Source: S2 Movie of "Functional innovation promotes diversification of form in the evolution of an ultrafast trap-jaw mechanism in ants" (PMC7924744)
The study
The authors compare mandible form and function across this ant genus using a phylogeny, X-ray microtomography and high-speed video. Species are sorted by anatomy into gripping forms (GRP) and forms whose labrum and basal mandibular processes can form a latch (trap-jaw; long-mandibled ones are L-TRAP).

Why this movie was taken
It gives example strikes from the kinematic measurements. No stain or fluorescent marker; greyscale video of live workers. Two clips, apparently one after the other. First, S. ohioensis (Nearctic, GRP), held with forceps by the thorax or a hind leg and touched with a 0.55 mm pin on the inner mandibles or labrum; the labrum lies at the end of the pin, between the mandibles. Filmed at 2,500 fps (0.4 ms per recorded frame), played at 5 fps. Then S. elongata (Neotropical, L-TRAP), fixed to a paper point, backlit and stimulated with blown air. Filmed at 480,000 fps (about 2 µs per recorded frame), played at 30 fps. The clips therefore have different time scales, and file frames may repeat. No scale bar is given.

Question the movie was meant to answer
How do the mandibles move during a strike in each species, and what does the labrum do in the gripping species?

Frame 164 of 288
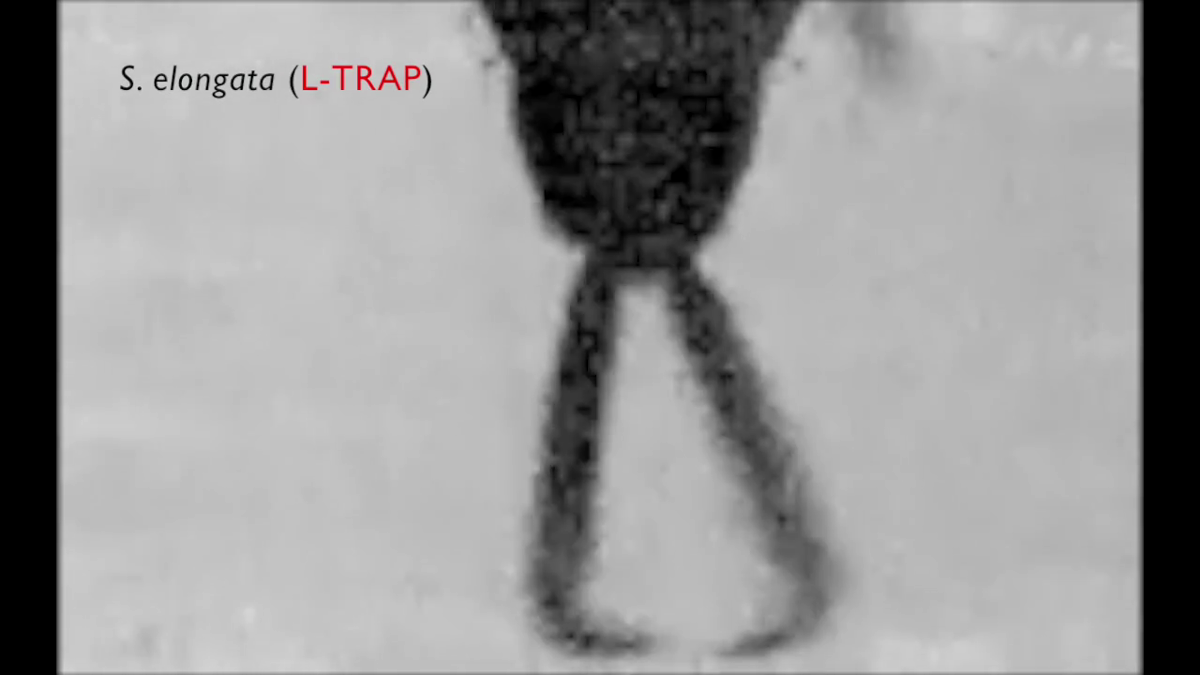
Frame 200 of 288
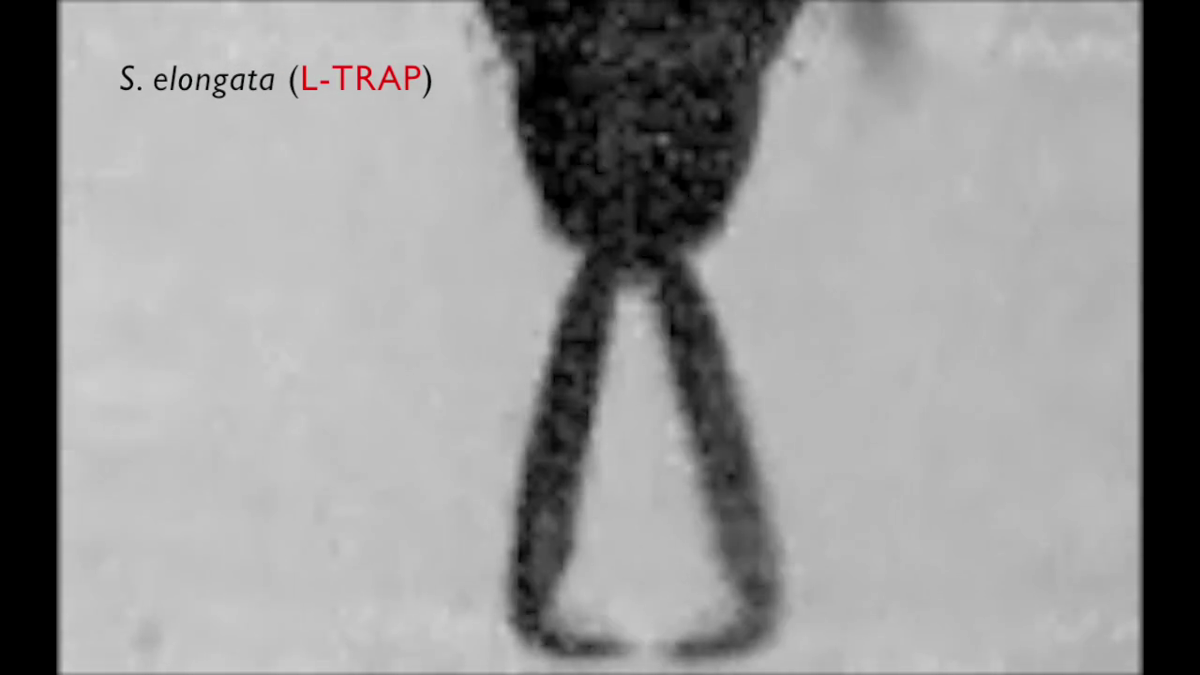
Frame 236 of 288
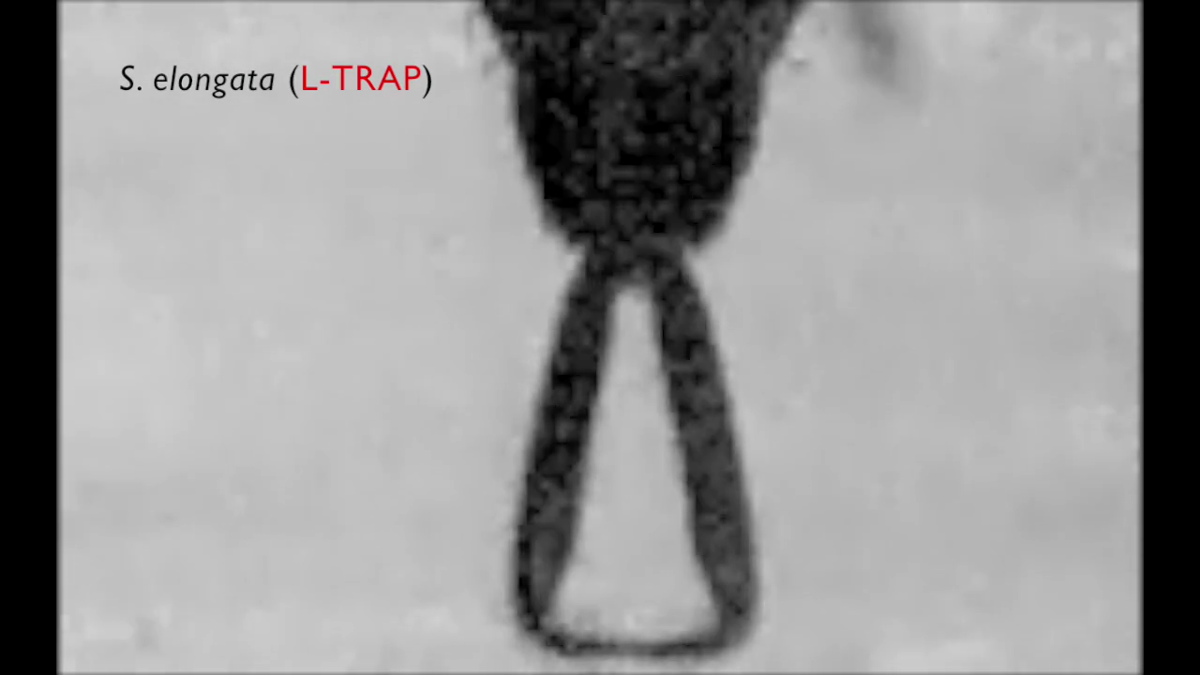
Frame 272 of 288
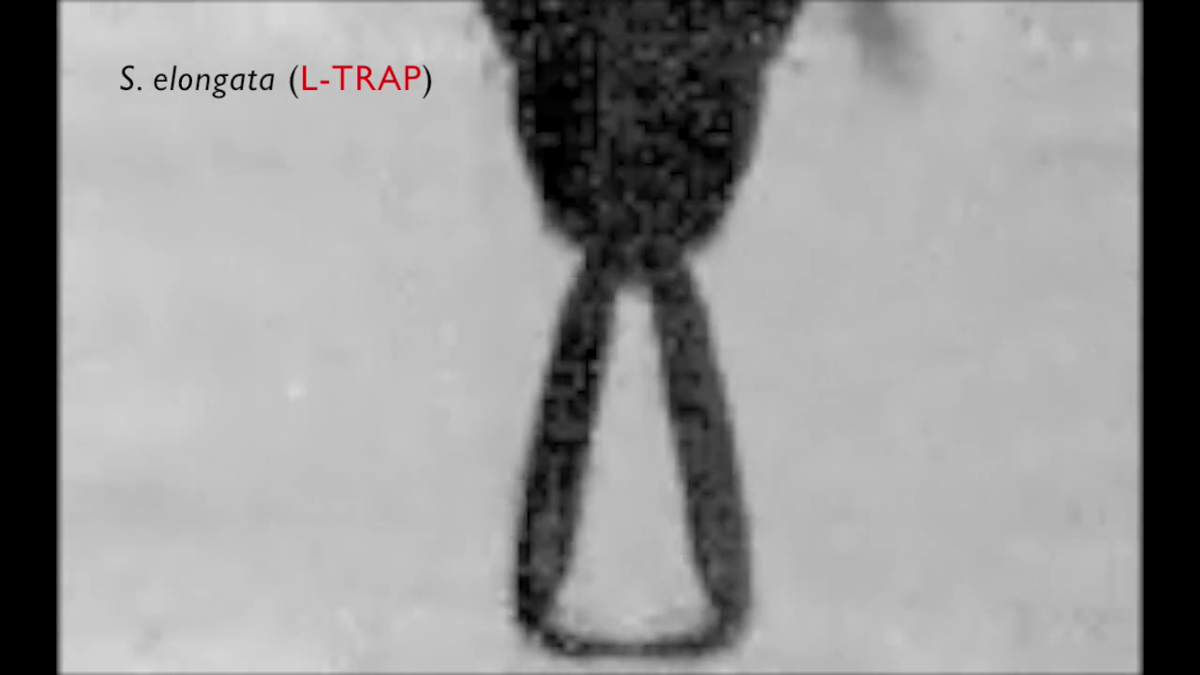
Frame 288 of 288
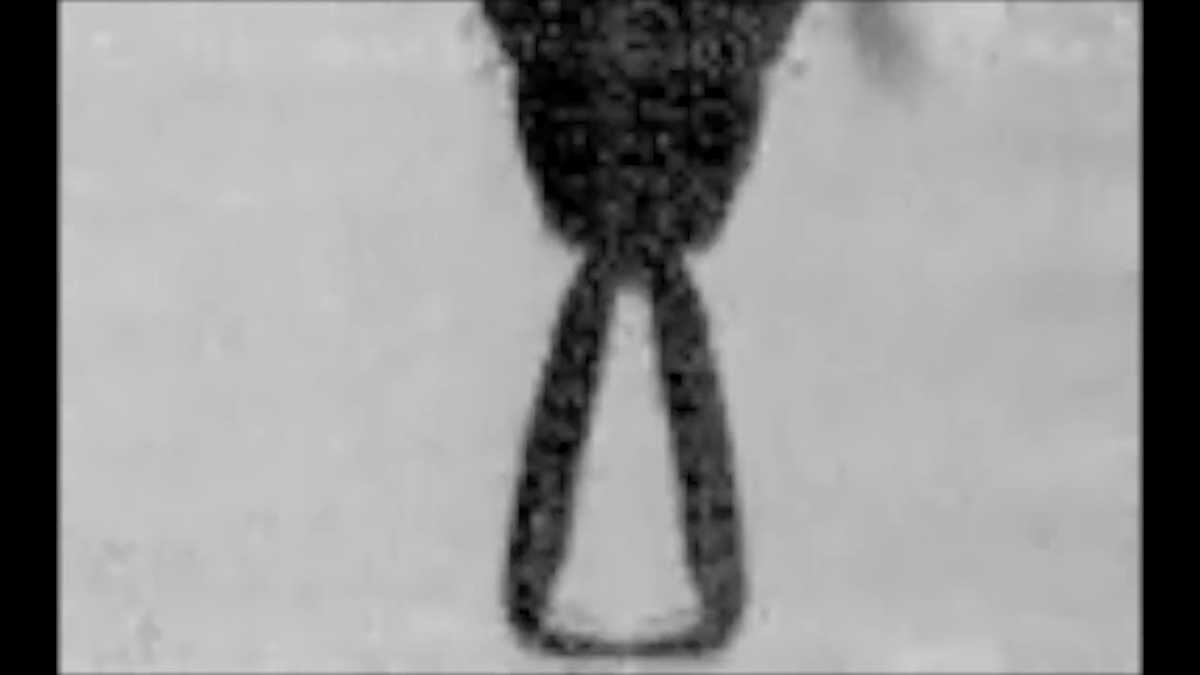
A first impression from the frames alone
The larger swing passes from one mandible to the other, so the jaws may exchange energy. At the first reopening (about frame 173) one blade swings to roughly 50° from the head axis and its partner to about 30°. By about frame 214 the partner is further out and the first blade lags. In the last clear swing (about frame 246) the partner does nearly all the moving. Two independent damped jaws would not be expected to swap dominance unless their damping differed. My inference is that energy passes between them by tip or base contact, or through the shared front of the head capsule. This qualifies the notes' 'loosely coupled' reading: weak coupling plus a small frequency difference could also produce the swap.

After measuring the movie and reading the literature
One rebounding jaw is pushed by its partner
In one filmed empty strike of a trap-jaw ant, the two jaws sprang open and shut several times, and one of them moved as if its partner pushed on it whenever they nearly closed, while the jaw that first swung widest lost nearly all its motion.

A Strumigenys elongata worker strikes at nothing, and its jaws rebound. This is one strike by one ant, seen from one side. No other movie of the paper can show whether it repeats. A second view, repeat strikes and hook trimming could not be run.

The reader's change of leader is real. The jaws close within one or two degrees of each other, but the image-right jaw reopens to 49 degrees and the left to 31. The right then peaks at 34 and 18 and almost stops; the left peaks at 23, 21 and 17. The lead at frame 214 is partly a lag; by 246 the left jaw does nearly all the moving.

Does one jaw act on the other? For the left jaw, the evidence is good. Its third inward swing is deeper than its second in 5 of 5 ways of measuring the angle, which no single passive jaw swinging alone should do. In the earlier swings the right jaw had come to or across the midline. When each of three closures was left out in turn, a push that depends on the gap between jaws predicted the left jaw best in 3 of 3. Away from closure both jaws have nearly the same frequency, 15-16 kHz, so different tuning is not needed, and steady weak coupling adds little.

For the right jaw, the same test came out against contact: another model was better in 3 of 3 closures, with an own stop or plain linear spring. A two-way exchange is therefore not shown. Nor is energy regularly passed on. The right jaw loses energy at 3 of 3 closures; the left gains at most at one, and that gain depends on the angle measure. The left leads later chiefly because the right has lost its swing.

The site is also untested. The hooks look joined below about 25.6 degrees of gap, but the force begins near 20-22, with wide limits, and the jaws rest near 24.5. At frame 182 the hooks pass one another. The source's S1 Text says that apical teeth overlap and that a labral pocket houses the basal processes, so hooks and bases both remain possible.

The source paper measures closing alone. Fig 4 ends at the first closure and Fig 3 shows no kinematics; I found no mention of rebound in the text searched. The nearest paper opened, on Mystrium, concerns jaws pressed together to load a strike. What is left as new is narrow: in one strike, one jaw's rebound depends on where its partner is.

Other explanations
1. Independent jaws with different damping or own stops (0.12 for the pair; good for R alone). For: R's own-stop fit 0.951 vs contact 0.954; flexible single-blade fits R2 0.96 (L), 0.99 (R). Against, for L: negative drag coefficients needed and troughs in the wrong order (7.0, 8.0, 9.3; observed 9.9, 9.8, 7.1); loses 3 of 3 held-out closures.
2. Continuous linear coupling plus a small frequency difference (0.06). Linear partner terms raise R2 only 0.65 to 0.71 and 0.76 to 0.77; simulated 0.77 and 0.83 against 0.91 and 0.98 with contact.
3. Contact at the bases, or of basal processes with the labrum (about 0.4, given contact). S1 Text describes a labral pocket that houses the basal processes in rapid closure. Bases are hidden; not excluded. Could also give R its own stop.
4. Out-of-plane motion or blade bending/twist (0.07 as main cause). Length is stable in open frames; closed frames not measurable; late blades look bowed. Not excluded by one view.
5. Muscle: unlikely at 40-60 us per cycle (established knowledge).

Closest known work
Nearest opened: PMC6304126 (passages), Mystrium snap-jaws: two mandibles press on each other and take unequal roles in power. Differs: contact loads the strike; the passages retrieved do not describe rebound. What is left as new: evidence in one strike that one jaw's rebound depends on the other's position.
PMC7924744 (opened; source): same strike, analysed only to closure.
PMC7289866 (opened, passages): termite jaws press before a snap; same difference.
PMC4429970 (opened, passages): Odontomachus jaw jumps; no relevant passage on rebound.
PMC10577034 (not opened, abstract opening): mandible joints are not all simple hinges; a caution for one view.
PMC12079660 (not opened, abstract opening): damped return of cricket antennae; no paired contact.
Nine searches found no post-strike coupling analysis; older trap-jaw papers outside this collection were not checked.

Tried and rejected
Held frames and head drift. Different natural frequency, linear coupling, quadratic drag, and for L own-angle stop and nonlinear uncoupled models. Reciprocal contact on R: not supported by leave-one-closure-out. Energy gain by L as a general rule: rejected, at most 1 of 3 closures. Partner time-shift control: selective for L only. First hook-gap and closed-blade length measures were faulty, gap replaced in a check. Forward prediction of late R from early frames fails. Angles before frame 158 are unreliable.

